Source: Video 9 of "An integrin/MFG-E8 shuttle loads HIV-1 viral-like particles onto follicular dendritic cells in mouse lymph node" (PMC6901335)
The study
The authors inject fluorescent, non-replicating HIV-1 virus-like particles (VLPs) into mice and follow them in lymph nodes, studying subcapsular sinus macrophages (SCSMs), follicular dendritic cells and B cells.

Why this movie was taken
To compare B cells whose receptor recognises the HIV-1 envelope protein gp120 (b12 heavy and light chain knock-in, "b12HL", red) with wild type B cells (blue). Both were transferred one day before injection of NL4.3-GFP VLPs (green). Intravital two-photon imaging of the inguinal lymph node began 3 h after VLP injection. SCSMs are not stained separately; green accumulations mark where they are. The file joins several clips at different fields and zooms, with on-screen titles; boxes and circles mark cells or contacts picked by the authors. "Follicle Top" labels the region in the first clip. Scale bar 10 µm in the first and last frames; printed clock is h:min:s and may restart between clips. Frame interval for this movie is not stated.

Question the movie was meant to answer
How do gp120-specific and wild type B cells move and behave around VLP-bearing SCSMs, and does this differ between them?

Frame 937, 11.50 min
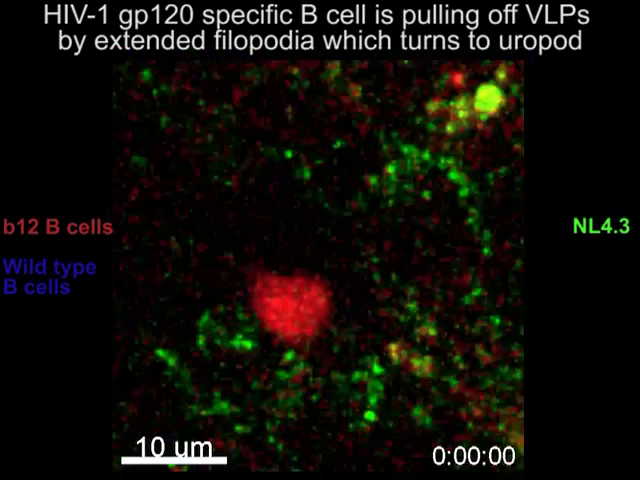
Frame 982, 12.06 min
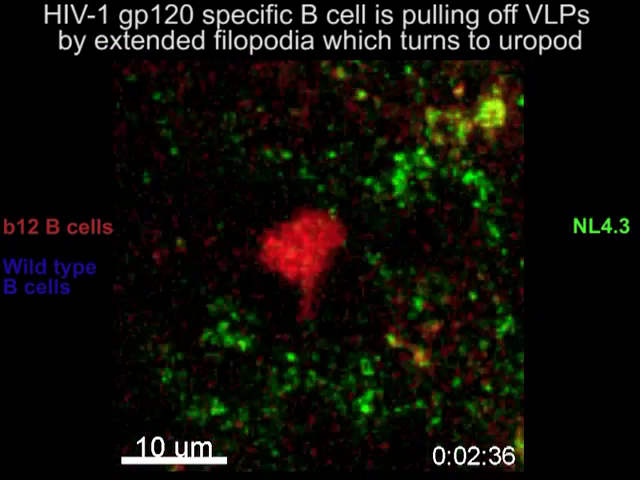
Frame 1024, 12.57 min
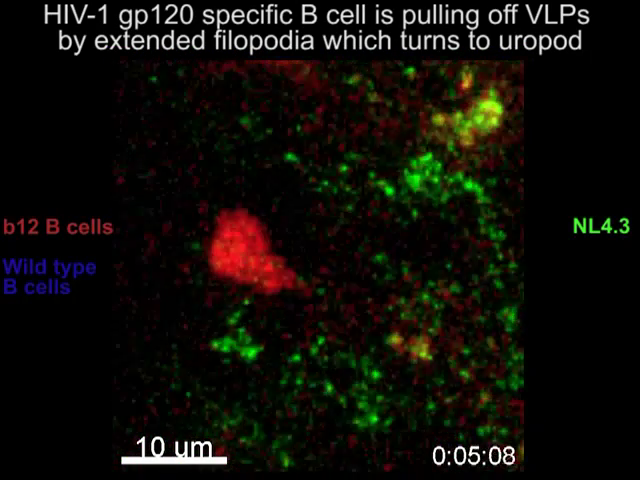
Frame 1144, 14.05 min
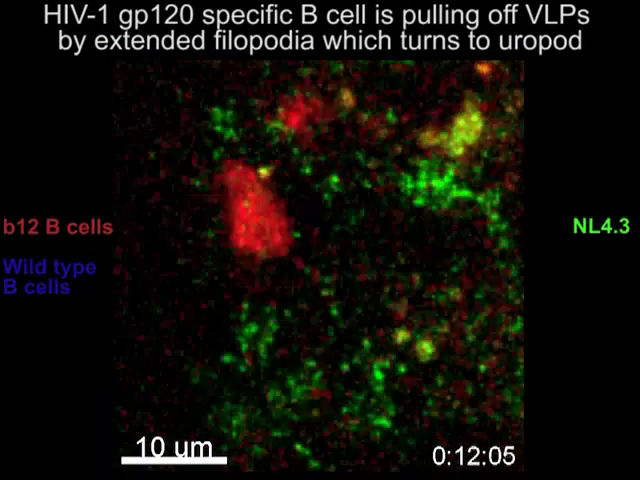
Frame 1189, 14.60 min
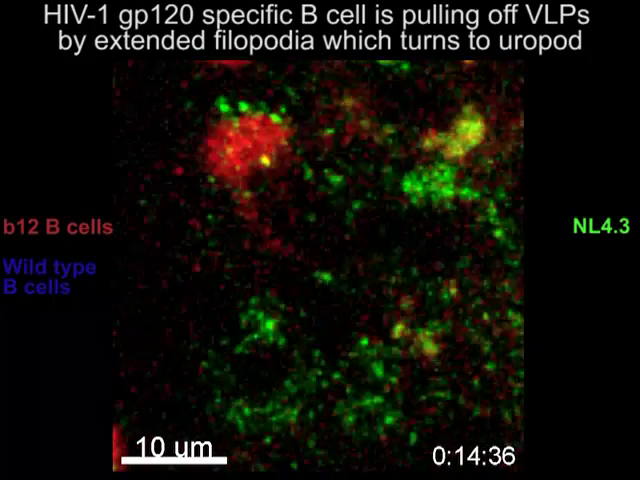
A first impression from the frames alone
A thin b12HL tail may pull a VLP, or the macrophage process holding it, without freeing it. Seen: the tail tip lies beside NL4.3-GFP and a punctum just beyond it moves about 1.8 µm to meet it, while most other VLPs barely shift. The punctum then gets no closer to the body. Known: B cells in other systems pull antigen off presenting membranes with actomyosin. Inference: force may be transmitted at the rear of a crawling cell, through a long tail, rather than at a frontal synapse, and the load stretches instead of detaching. The starting cluster also moves about 1 µm the same way, so local tissue movement is a live alternative. One cell, one event.

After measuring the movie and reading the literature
Virus particles gather at tail, then stay behind
In one recorded event, a virus-like particle (VLP) moves about 2 µm up to the thin tail of an HIV-specific B cell, partly along with its surroundings, merges with others there, and a clump stays behind when the cell leaves; whether the tail pulled it is untested.

This is 1 event at 1 tail, and its cause is untested: no wild type tail, VLP lacking Env, myosin block, labelled macrophage membrane or raw stack was available. The local-motion test that could be run gave only modest support.

The b12HL cell in the last clip leaves a long thin tail, and green particles lie along its line. A punctum about 2 µm beyond the tail's bend moves up to it between frames 1093 and 1131, about 1.8 µm in roughly two minutes; 9 of 9 tracking settings agree. It is the largest drift-corrected displacement among 73 puncta. Only 6 of 530 tracks away from the tail moved as far, though the site was picked after looking.

Near neighbours temper this. They move 4.5-6.5 px the same way, leaving 1.1-1.5 µm of its own motion and ranks of 2 to 9 of about 70; later windows show nothing unusual. The cluster at lower left has moved 19 px the same way by 1163. Either the surroundings are drawn along, or local tissue moves and the tail is incidental.

Two details refine the first reading. A faint red thread runs below the bend along the punctum's later path, so the particle may have sat on the tail's distal extension and come in as it shortened. And early in the approach the cell body moves toward the particle, which favours tail shortening over towing by a crawling cell. Both are inferences.

At the end up to three green peaks merge at the tip into one brighter clump. The body moves off, its distance growing from about 9 to 16 µm. The tail tip withdraws while the clump stays, a gap of about 4 µm. The first punctum probably joined the clump, but 2 of 9 forward and 3 of 9 backward links fail. A thread below detection, or a part carried off unseen, cannot be excluded.

The source paper reports b12 cells pulling VLPs on their uropods and captions this clip as extraction. Figure 7 tracks no VLPs. The caption may refer to another particle, and the cell's green content does rise late in a green-rich area. An earlier paper reports gp120 extracted into b12HL uropods, and virus transport along retraction fibres is known in culture.

What is left as new is one clump gathered at a B cell tail and left behind. In the same file another cell holds a VLP at its neck for an hour without pulling it in, and one leaves with green at its rear. The decisive test is the raw stack with labelled macrophage membrane, many tails, and wild type tails at matched distance.

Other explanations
1. Local tissue or macrophage motion, tail incidental: 35%. For: neighbours move 4.5-6.5 px the same way; the lower-left cluster reaches 19 px; merging could be a macrophage process retracting. Against: the punctum moves earlier and further, residual 1.1-1.5 µm in three windows.

2. Retrograde surface transport along a fixed tail extension, no pull on the macrophage: a sub-form of the leading reading, not separable here. Motion along the thread line fits.

3. Chance, tracking or focus artefact: 20%. For: puncta blink, fuse and swap; 2 of 9 forward and 3 of 9 backward links fail; 6 of 530 other tracks move as far; the site was chosen after looking. Against: a continuous kymograph streak, 9 of 9 links agreeing up to 1131.

4. True extraction and carriage on the uropod, as the caption says: not supported for this clump, which stays behind. Not excluded for other VLPs: body green/red rises from 0.115 at 1137 to 0.24 at 1185 as the cell enters a green-rich area, and part of the merged group could have left unseen.

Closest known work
Nearest: PMC6901335 (source; opened): the same clip, pulling reported as successful extraction. Left as new: the clump stays behind in this 1 event.

PMC4574315 (opened): in vivo gp120-specific b12HL B cells extract gp120 from lymph node macrophages and hold it in their uropods; notes the same for HEL B cells (Suzuki 2009, not opened); could not judge macrophage membrane pinching. Differs: gp120 protein, successful extraction.

PMC2518865 (opened): virus particles ride filopodia and retraction fibres toward the HeLa cell body by actin flow, needing myosin II. Similar motion; differs in cell, virus and culture.

PMC11331050 (opened): subcapsular macrophage-B cell synapses in culture; restates that B cells pull and extract less from stiff presenting cells. No tail pulling in the passages read.

PMC5986709 (abstract only): myosin IIa-deficient B cells extract membrane antigen less well.

PMC9072412 (opened): memory B cells take up antigen from sinus macrophages; no tail mechanics in the passages read.

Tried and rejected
Whole-field drift: rejected as the full cause, median shift (+3,0) px. Local shared motion: not rejected. Repeated frames: none. Green bleed-through making the red thread: unlikely at frames 1041-1061, y 305-325; not excluded near y 335 or at 1061-1081, where green is brighter. Chance null from tracks away from the tail: the move is uncommon, 6 of 530, but not unique, and the site was chosen after looking. Single-particle identity to the end: not secure, 7 of 9 forward and 6 of 9 backward links; the earlier claim that one tracked VLP stays behind is narrowed to a merged clump. Repeat in the 1 h cell: its neck VLP varies within about 15-20 px (up to 2 µm) in x with no directed approach, so it supports holding only. Videos 8 and 10 could not test it. Wild type tail control: no blue cell in the frames viewed of this clip. Delivery to the body: not seen; distance rises after 1131.

